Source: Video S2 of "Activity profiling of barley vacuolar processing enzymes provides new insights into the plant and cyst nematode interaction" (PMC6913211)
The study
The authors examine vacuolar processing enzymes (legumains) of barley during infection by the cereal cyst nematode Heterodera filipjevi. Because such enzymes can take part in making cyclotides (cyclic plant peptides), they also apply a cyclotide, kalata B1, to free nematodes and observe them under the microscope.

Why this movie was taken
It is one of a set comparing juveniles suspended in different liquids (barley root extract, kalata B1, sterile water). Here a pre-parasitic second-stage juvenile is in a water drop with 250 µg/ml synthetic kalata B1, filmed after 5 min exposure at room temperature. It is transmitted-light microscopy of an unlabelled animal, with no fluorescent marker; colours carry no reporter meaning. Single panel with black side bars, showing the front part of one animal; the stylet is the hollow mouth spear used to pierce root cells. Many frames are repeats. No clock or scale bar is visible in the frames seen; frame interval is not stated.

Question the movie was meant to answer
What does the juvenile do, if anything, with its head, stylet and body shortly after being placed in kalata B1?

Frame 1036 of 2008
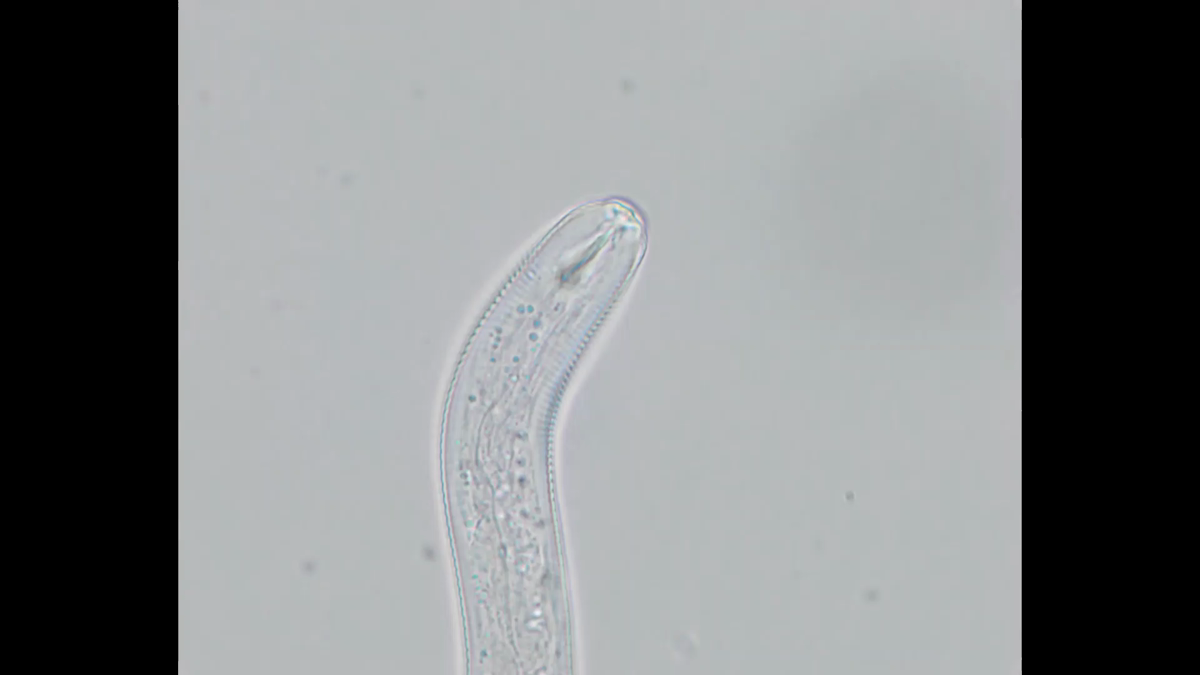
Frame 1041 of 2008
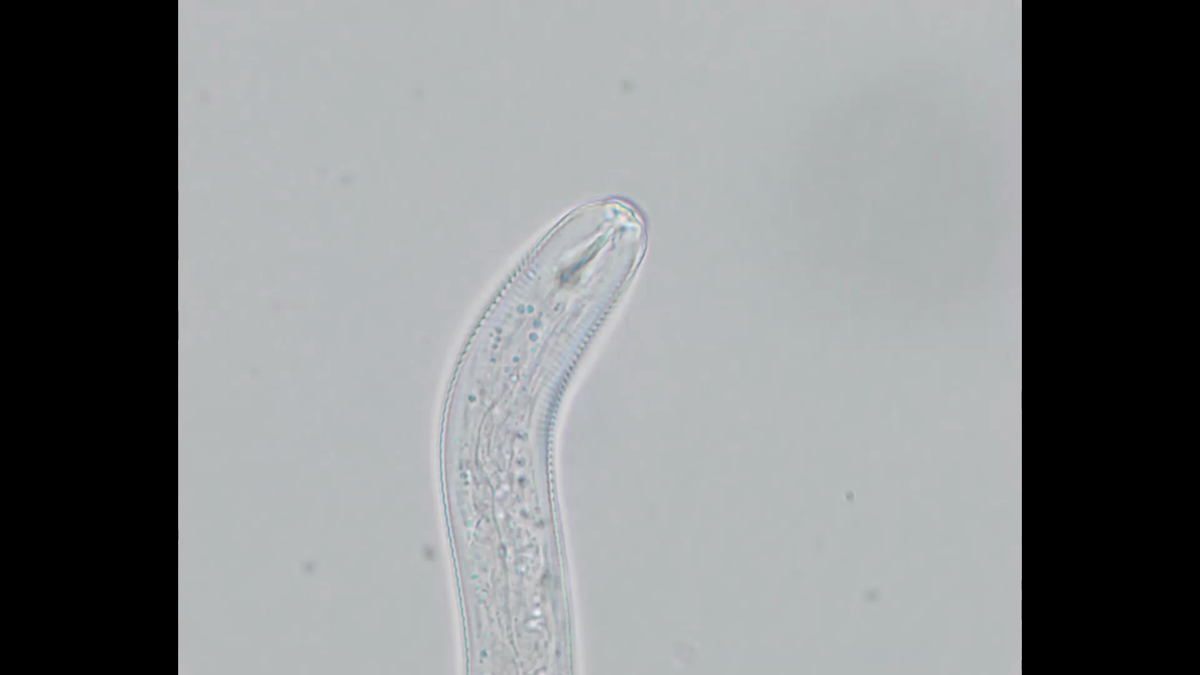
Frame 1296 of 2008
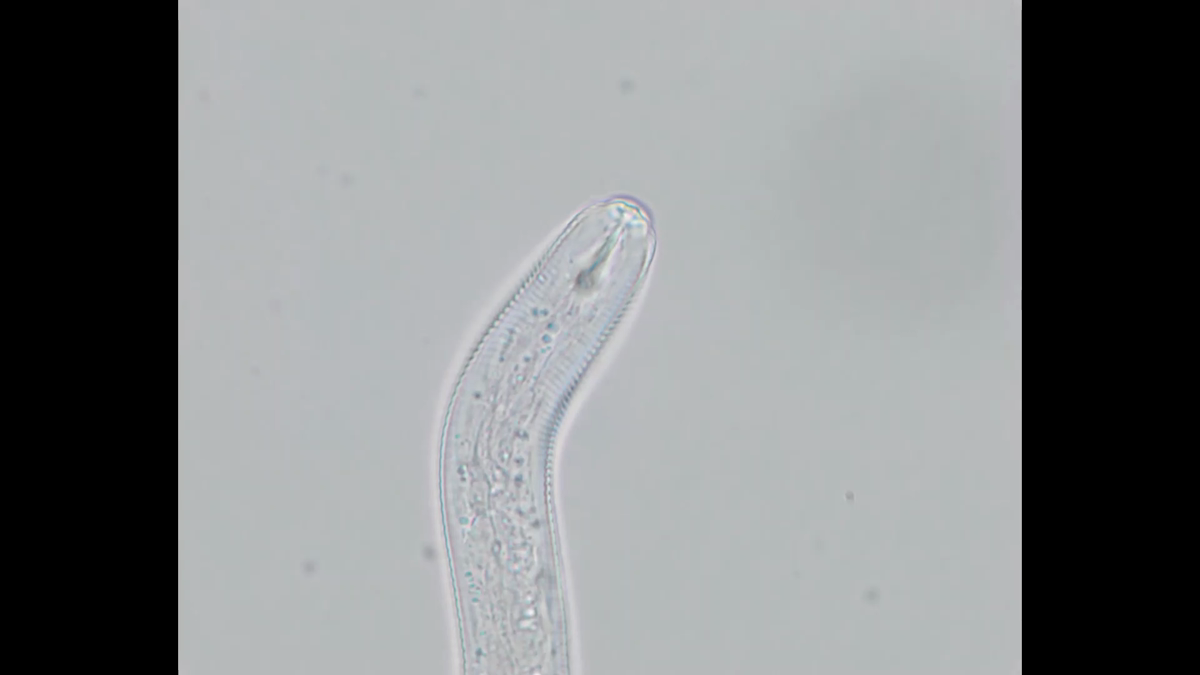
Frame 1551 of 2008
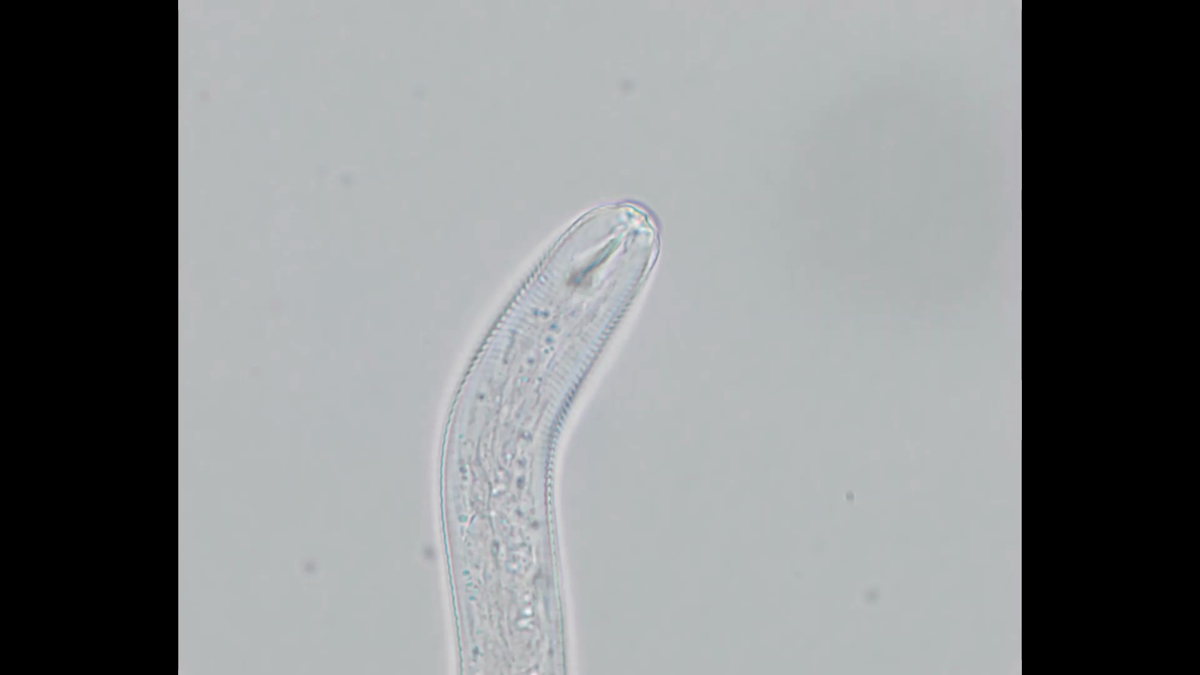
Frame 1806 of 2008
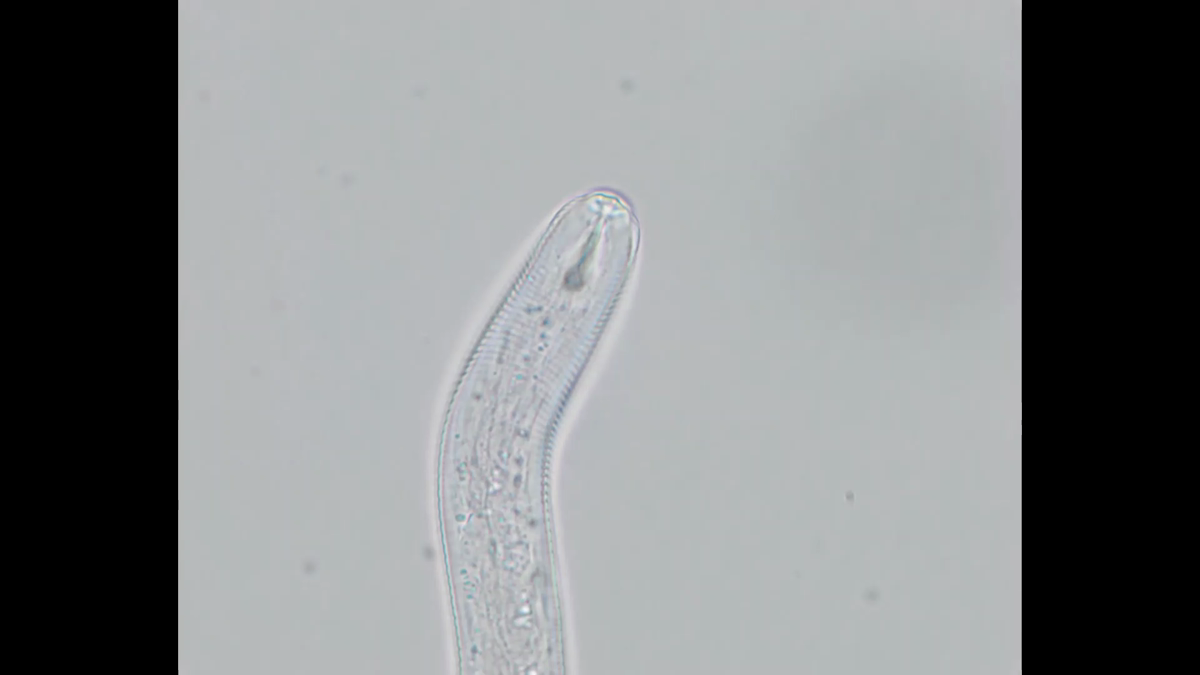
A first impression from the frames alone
The stylet makes evenly spaced, incomplete strokes that continue while the body is quiet. Seen in the frame-by-frame notes (the contact sheets are too sparse to resolve it): knobs and shaft dart toward the lips by about 3 to 6 per cent of the knob-to-framework distance, return more slowly, and in this part often recur about 35 to 45 frames apart. No tip emerges. Most strokes between 1551 and 1806 occur while the lips stay in place. Established: protractor muscles pull the knobs forward, and elastic return retracts the stylet. Inference: a pattern generator for the protractors may run at low output, largely independent of locomotion. Full thrusting might then be a graded increase in this rhythm rather than a separate switched behaviour. The background describes neither a rhythm nor subthreshold strokes, and one animal cannot show whether kalata B1 causes them.

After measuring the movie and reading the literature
Small, fairly regular mouth-spear strokes in kalata B1
In one filmed clip of a cyst nematode in the plant peptide kalata B1, the mouth spear makes 20 small, fairly regular forward strokes, some while the head is nearly still; this looks like a slower, weaker form of the spear thrusting seen in root juice, and the authors already reported the slow, rare movements in words.

What could not be tested comes first. There is one clip per liquid, no clock, no dose series and no continuous passage from small strokes to full thrusts. So neither the role of kalata B1, nor a pattern generator, nor a graded switch to full thrusting can be decided. Independence from head movement was tested and is not supported as stated.

A juvenile pierces root cells when muscles pull the stylet knobs forward. In frames 1041-1900, I found 20 strokes: the knob-to-lip distance shortens over about 12 frames and returns more slowly, by a median 3.7%, range 1.8-7.0%. Eleven of 20 lie in the claimed 3-6%. In five strokes checked against fixed dirt, knobs advanced 1-2 px while dirt moved 0.1 px or less. No tip emerged in the 2 of 20 strokes viewed enlarged.

Spacing is fairly regular: 15 of 19 intervals are 36-44 frames, CV 0.23. This beats random onsets, but only weakly once a 28-frame dead time is allowed (p=0.028), and not when the poorly tracked last dip is included (p=0.23). A long recovery period may therefore suffice. The earlier segment, across a cut, has 16 larger, less regular strokes (6.5%, CV 0.38); it may be another animal.

Strokes do occur with a still head, but only 8 of 20 had lip motion of 1 px or less. Head-angle speed is raised at onset in both segments, possibly in part because the axis runs through the knobs.

In root extract, 18 strokes recur every 12.5 frames, mostly by 6-9%, with a tip visible in some crops. In water, 224 of 515 samples show no series, though there are three isolated dips, one of 1.8%. Frame rates may differ between files, so the rate comparison is provisional.

The paper already says that stylet movements are much slower and rarer in kalata B1 than in root extract and do not occur in water. It gives no interval or amplitude in the text read, and Figures 5 and 6 and Table S1 show other things. In Globodera, rhythmic thrusting under serotonin is known and any forward-and-back knob movement counts as a thrust; low thrust rates are known in Meloidogyne.

I conclude that these are ordinary stylet thrusts at low rate and mostly small size (about 80%). What is left as new is a measurement from one clip: modest size, fairly even spacing, and some strokes while the head is still.

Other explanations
1. Timing set by recovery or a long refractory period, not a pattern generator (about 40%, compatible with the best explanation). For: regularity is weak beyond a 28-frame dead time (p=0.028, 0.056 in the first segment, 0.23 with the last dip). Stroke size rises with preceding interval in the first segment (rho 0.66, p=0.008). Against: that mainly reflects a more fully returned start (rho 0.88); trough position does not depend significantly on interval (rho -0.42, p=0.12), and the second segment shows no significant effect (p=0.15).
2. Graded small-stroke mode that grows into full thrusting (about 15%). For: amplitude spans 1.8-9.1%. Against: 0 continuous records pass from small strokes to tip-emerging thrusts; the two segments are separated by a cut and differ in focus and tilt; the first segment's 5.5-9.1% is already in the range of root-extract strokes.
3. Twitching from an effect of kalata B1 on muscle or membrane (about 10%). Not testable here: no dose series or kalata-plus-extract movie.
4. Frame jitter, dirt, focus or repeated frames (under 5%). Against: dirt 0.10 px or less in 5 of 5 tested strokes; falls and returns span several samples. Not tested: direct coincidence of strokes with repeated frames; 19 successive sampled pairs are near-identical.

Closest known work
PMC6913211 (opened, passages): nearest; same movie. Same: slow, rare stylet movement in kalata B1, more in extract, none in water. Left as new: interval and amplitude numbers for one clip.
PMC7556481 (opened, passages): Globodera pallida juveniles; rhythmic thrusting under serotonin or fluoxetine, about 50-58 per minute, scored by knob movement. Differs: per-minute counts, no interval distribution or amplitude in passages read, no cyclotide.
PMC13685373 (opened, passages): Meloidogyne graminicola; 41.7 thrusts per minute at best root-border-cell density, 7.3 at the highest, none in water. So low-rate thrusting is known.
PMC10657207 (opened by term search): no match for stylet thrusting or rhythm.
Electrical recordings of stylet activity in cyst nematodes are recalled from memory and were not found.

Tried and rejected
First water tracking lost the fast head and was discarded. The replacement reproduced the first segment (r=0.99, 16 strokes) but agreed poorly with the first tracker in the second segment with its default patches (r=0.52), so second-segment values rest on the first tracker, its kymograph and crops. At half sampling it lost lock after 69 of 129 samples with 7 strokes found. Its stroke size was clipped in a check and widened in a check. No artificial stroke was planted in the water movie, so its sensitivity there is unproven, and one stretch has unusually low noise (0.05% per sample). In S1, 123 of 362 sampled pairs are near-identical, so its CV is coarse. A size-follows-interval rule was rejected as mainly incomplete return. Two water panels overlap in the a check plot by my error; the numbers are separate.

